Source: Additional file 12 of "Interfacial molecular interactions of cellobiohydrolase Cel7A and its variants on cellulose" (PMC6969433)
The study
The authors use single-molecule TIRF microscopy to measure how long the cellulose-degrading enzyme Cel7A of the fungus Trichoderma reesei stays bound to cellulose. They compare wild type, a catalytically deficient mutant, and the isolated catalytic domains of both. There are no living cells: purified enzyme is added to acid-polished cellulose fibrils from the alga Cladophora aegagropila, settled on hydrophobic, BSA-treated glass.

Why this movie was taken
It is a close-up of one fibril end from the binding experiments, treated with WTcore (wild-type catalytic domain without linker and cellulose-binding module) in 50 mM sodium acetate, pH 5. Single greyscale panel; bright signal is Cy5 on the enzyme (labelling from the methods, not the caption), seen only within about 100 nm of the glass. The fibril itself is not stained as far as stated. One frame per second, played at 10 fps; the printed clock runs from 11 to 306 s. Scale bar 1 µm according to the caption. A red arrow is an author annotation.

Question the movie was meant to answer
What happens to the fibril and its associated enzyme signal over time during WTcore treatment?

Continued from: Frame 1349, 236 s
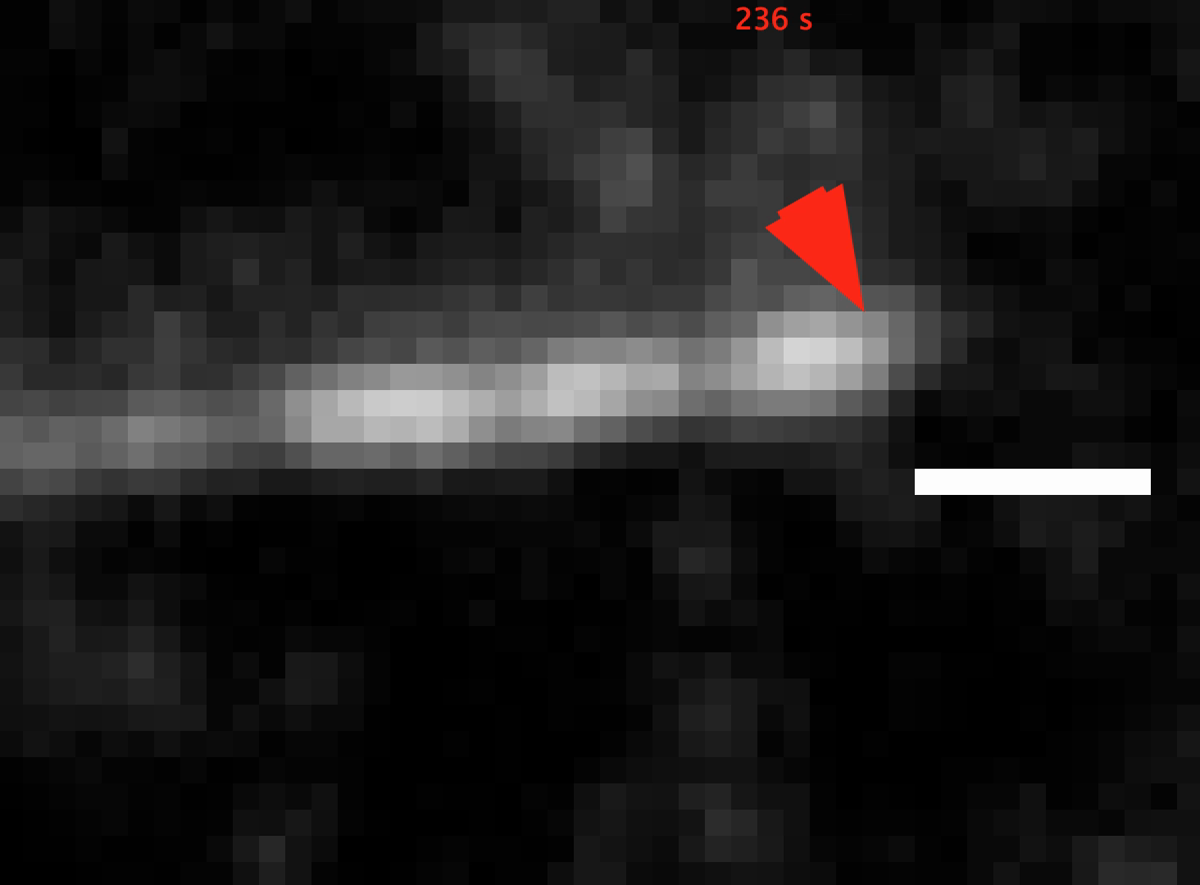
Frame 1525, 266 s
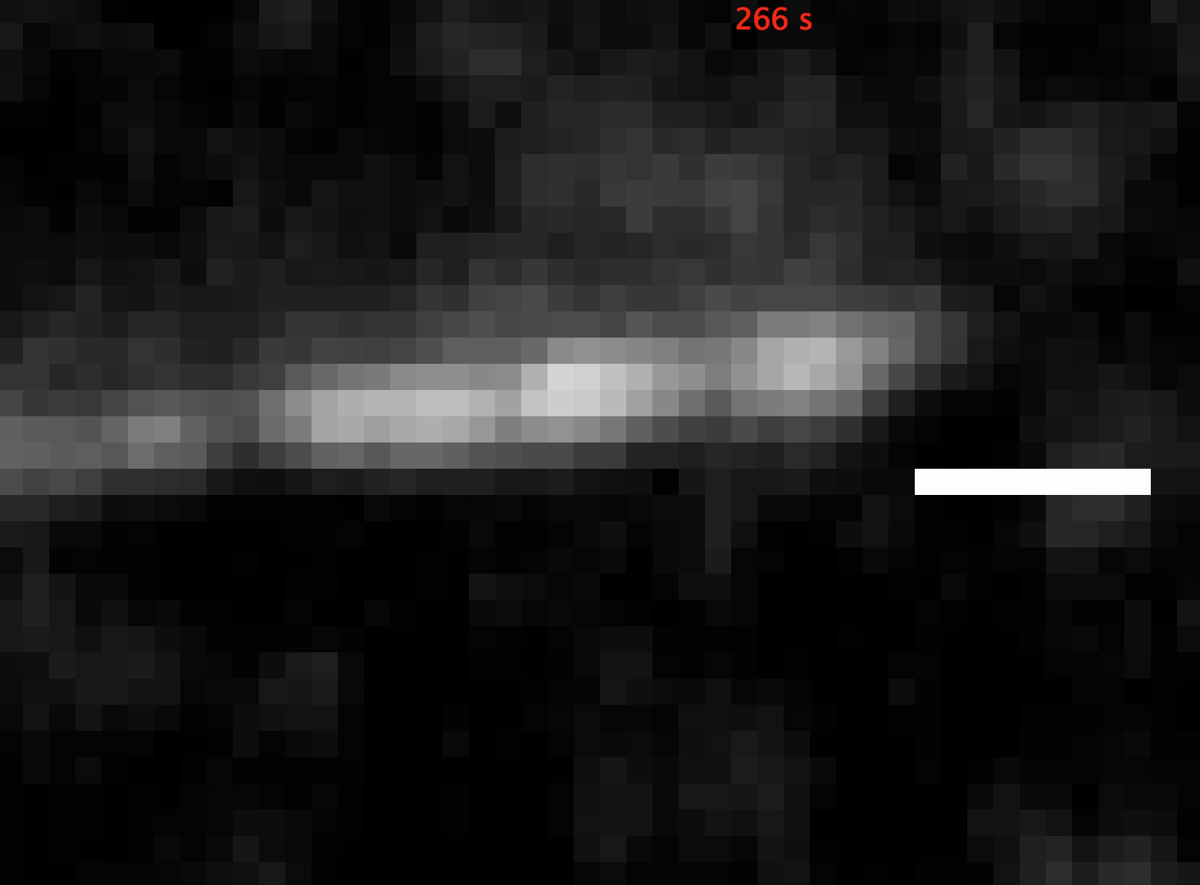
The straightened cellulose end holds its new position through 266 s: the WTcore-loaded tip neither swings back nor shortens, and creeps at most a further 0.02 µm or so in the same direction. The displacement at 234–236 s was therefore a lasting rearrangement. A quick step followed by near-rest suggests that the fibril lost a contact and settled into a new position, perhaps held by the glass or simply by its own stiffness.

The inner fibril has not recovered from its sudden dimming at 232 s either. The third and fourth patches stay roughly 20–30% below their earlier level, and so does much of the haze along that side. More than 30 s without return argues against dye blinking, and suggests that the stretch stayed slightly raised or that a neighbouring strand lifted or left for good. Whether enzyme cutting released it remains unknown.

Nearer the tip WTcore changes are smaller. The first patch is as bright as any up to about 246 s, then dims by several percent, while the second patch is briefly a little brighter around 252–263 s. Enzyme exchange or bleaching could explain this, as could slight rising of the tip; travel between these patches is too far for Cel7A in this time.

The fine-strand bands still come and go, weakening into haze by 266 s, so they show no clear peeling.

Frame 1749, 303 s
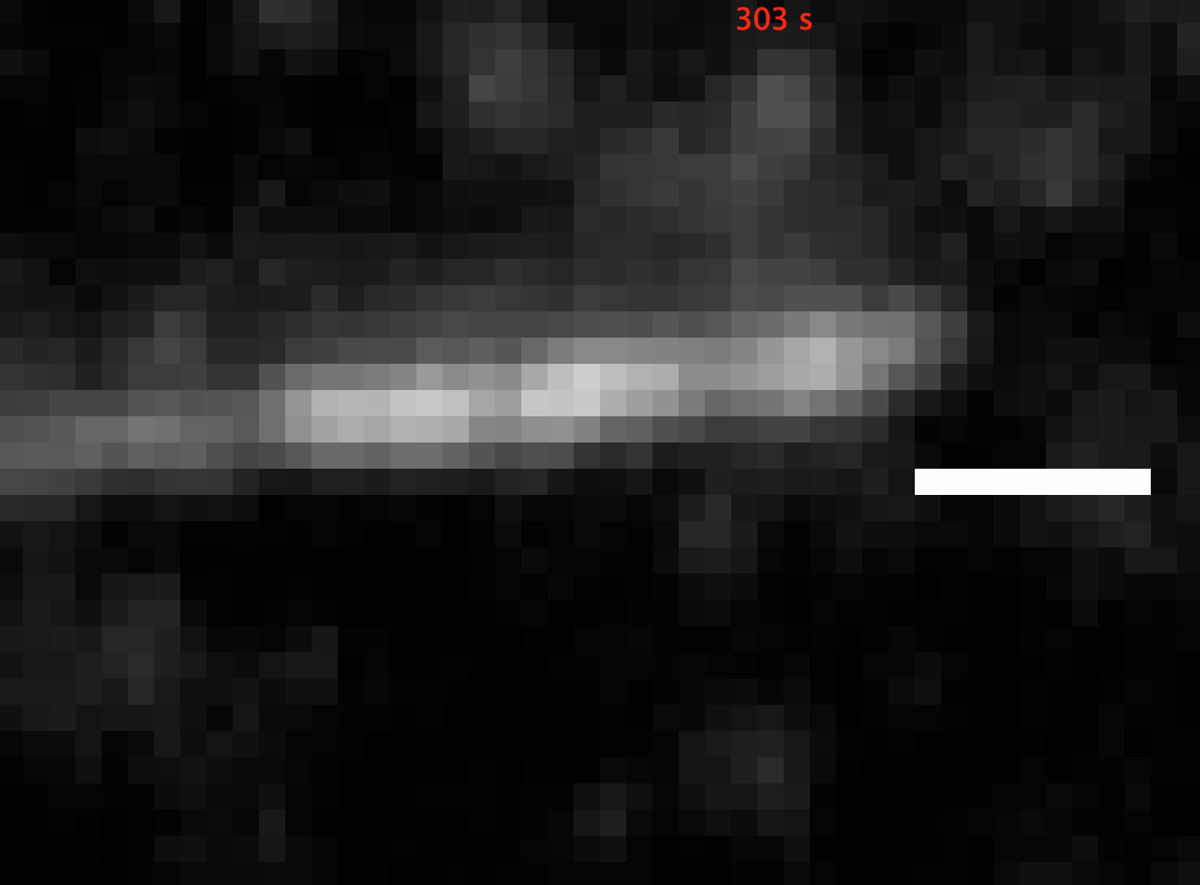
The straightened cellulose end keeps its new position through 303 s, nearly 70 s after it swung, and the tip does not shorten. The inner fibril is still as dim as it was just after 232 s, with only a small rise in the third patch from about 302 s. The lasting changes after almost five minutes are therefore two: a new shape at the end, and a weaker WTcore signal along the inner 2 µm and the haze beside it. Loss of a bound neighbouring strand would make the inner fibril truly thinner, whereas lifting from the glass would only make it look dimmer, and the unstained cellulose cannot tell these apart.

Otherwise WTcore loads the fibril to its tip and varies modestly. The second patch dims by several percent by 291 s and recovers only slightly by 303 s, which enzyme exchange, blinking or bleaching can explain. Any chain-by-chain digestion remains below what this diffraction-limited view can reveal.

The weakening of the fine-strand bands at 266 s was temporary. The inner spot on the slanting band returns at 284 and 296 s, and the steeper band strengthens again from about 285 s. These paths kept roughly their old places despite the tip's swing, so the strands are probably held on the glass. That makes active peeling by the enzyme less likely, though a loose contact with the fibril remains possible.

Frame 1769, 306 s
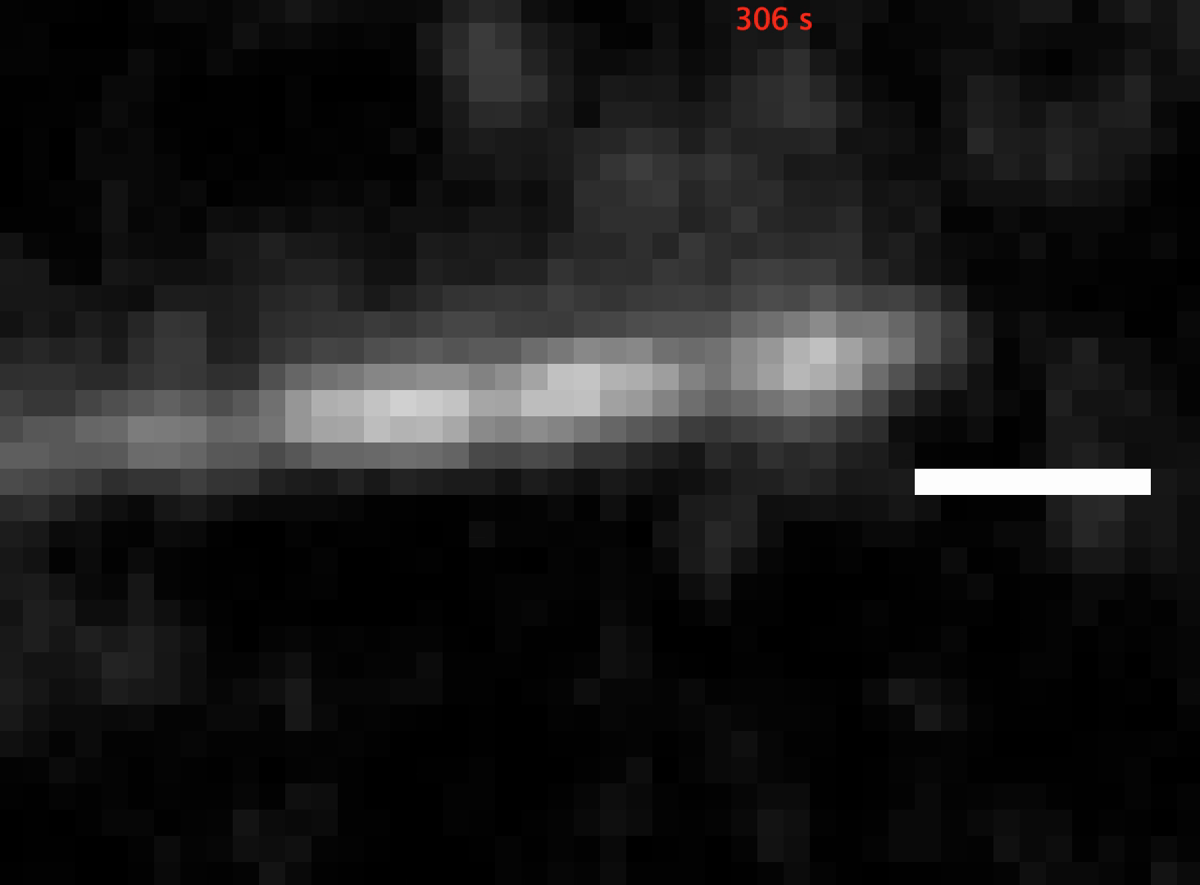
WTcore stays bound along the fibril, and the cellulose end keeps its new position to the end of the movie at 306 s. In these last 3 s the second patch from the tip dims at 305 s and partly recovers, and the steeper band beside the fibril fades in the last frame, both within the earlier flicker. The third patch keeps the small gain it made around 302–304 s, still well below its level before 232 s.

Across the whole treatment, this fibril made one quick rearrangement. Its inner stretch and the haze beside it dimmed together at 232 s, the end swung within the next 4 s, and both changes lasted about 70 s with no measurable shortening and the tip loaded throughout. A second WTcore-treated fibril from the same study did something similar on a larger scale: its tip swung about 1.4 µm within 1–2 s, its middle patch lost about half its signal in the same step, and it did not swing back. So sudden release, rather than gradual erosion, is what these two examples share.

Hydrolysis may have cut chains that held this fibril, but the movie cannot separate that from passive release. The informative comparison is the catalytically deficient core, which binds but should barely cut: the study's movies of it are wide fields too coarse to show a swing this small, so many ends would need filming close up. If they swing just as often, cutting is not needed.

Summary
Cel7A's catalytic domain, WTcore, binds cellulose without a cellulose-binding module. From other work, it threads single chains through its tunnel and cuts off cellobiose as it slides. Here its Cy5 signal traces about 4 µm of unstained fibril from 11 s onward, with about four brighter patches at lasting positions. Until 231 s the fibril end stays put while the patches flicker and the inner fibril and outermost tip slowly lose a little signal, probably through enzyme exchange, dye blinking and some bleaching. Faint signal beside the fibril recurs along repeatable paths, probably on fine cellulose strands. Then two linked changes come within about 5 s. Between 231 and 232 s the inner 2 µm of the fibril abruptly loses about a quarter of its signal, and the haze along that side about a third, while the two patches nearest the tip keep theirs. Between 234 and 236 s the end swings sideways by about 0.2 µm, away from the haze side, and loses its upturn. Both changes last to 306 s, with the end still loaded and no shorter.

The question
The movie answers this partly. WTcore remains associated with the fibril throughout, and the fibril end makes one quick, lasting bend, preceded by a sudden, lasting loss of enzyme signal from the inner fibril. The upturned end at 11, 124 and 199 s contrasts with the straighter end at 266 and 306 s. The tip patch moves across the fibril axis while the inner fibril stays in place, which argues against stage drift and enzyme sliding. The order, dimming first and swing about 3 s later, suggests that a contact or neighbouring strand gave way and the end then relaxed. The movie shows no clear shortening. It cannot show whether hydrolysis caused the release, because passive detachment or flow remains possible and single-chain removal would be invisible.

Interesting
First, the inner fibril dims in one second along about 2 µm, together with its haze. Independent unbinding or bleaching of many enzymes would be gradual, so this is probably lifting by tens of nanometres or the loss of an enzyme-carrying strand. I am confident of the drop and its persistence, not of its cause. In the study's other WTcore example the tip swung about 1.4 µm and the middle patch lost about half its signal in the same step, so the pairing may be general. Labelled cellulose with variable-depth TIRF, followed by atomic force microscopy, could separate lifting from loss.

Second, the enzyme patches keep their positions despite flicker, and the tip patch moves with the fibril. That suggests stable binding sites on the cellulose, perhaps defects or accessible chain ends, and fits reports that most Cel7A molecules sit still on cellulose [PMC8390518]. I am fairly sure the patches persist, less sure what they mark. Washing enzyme off, rebinding it in another dye and mapping defects would test this.

Third, the signal joining the first two patches already weakens from about 188 s, partly recovers, and is low again from 227 s, before the swing. The change is only about 5%, so I hold it loosely, but the bend lies close to this stretch. The faint side bands, by contrast, keep roughly their paths through the swing, suggesting glass-held strands rather than strands being peeled away; I am moderately confident. Cellulose staining before enzyme addition, with the catalytically deficient core filmed close up, would show whether these strands pre-exist and whether ends swing without cutting.

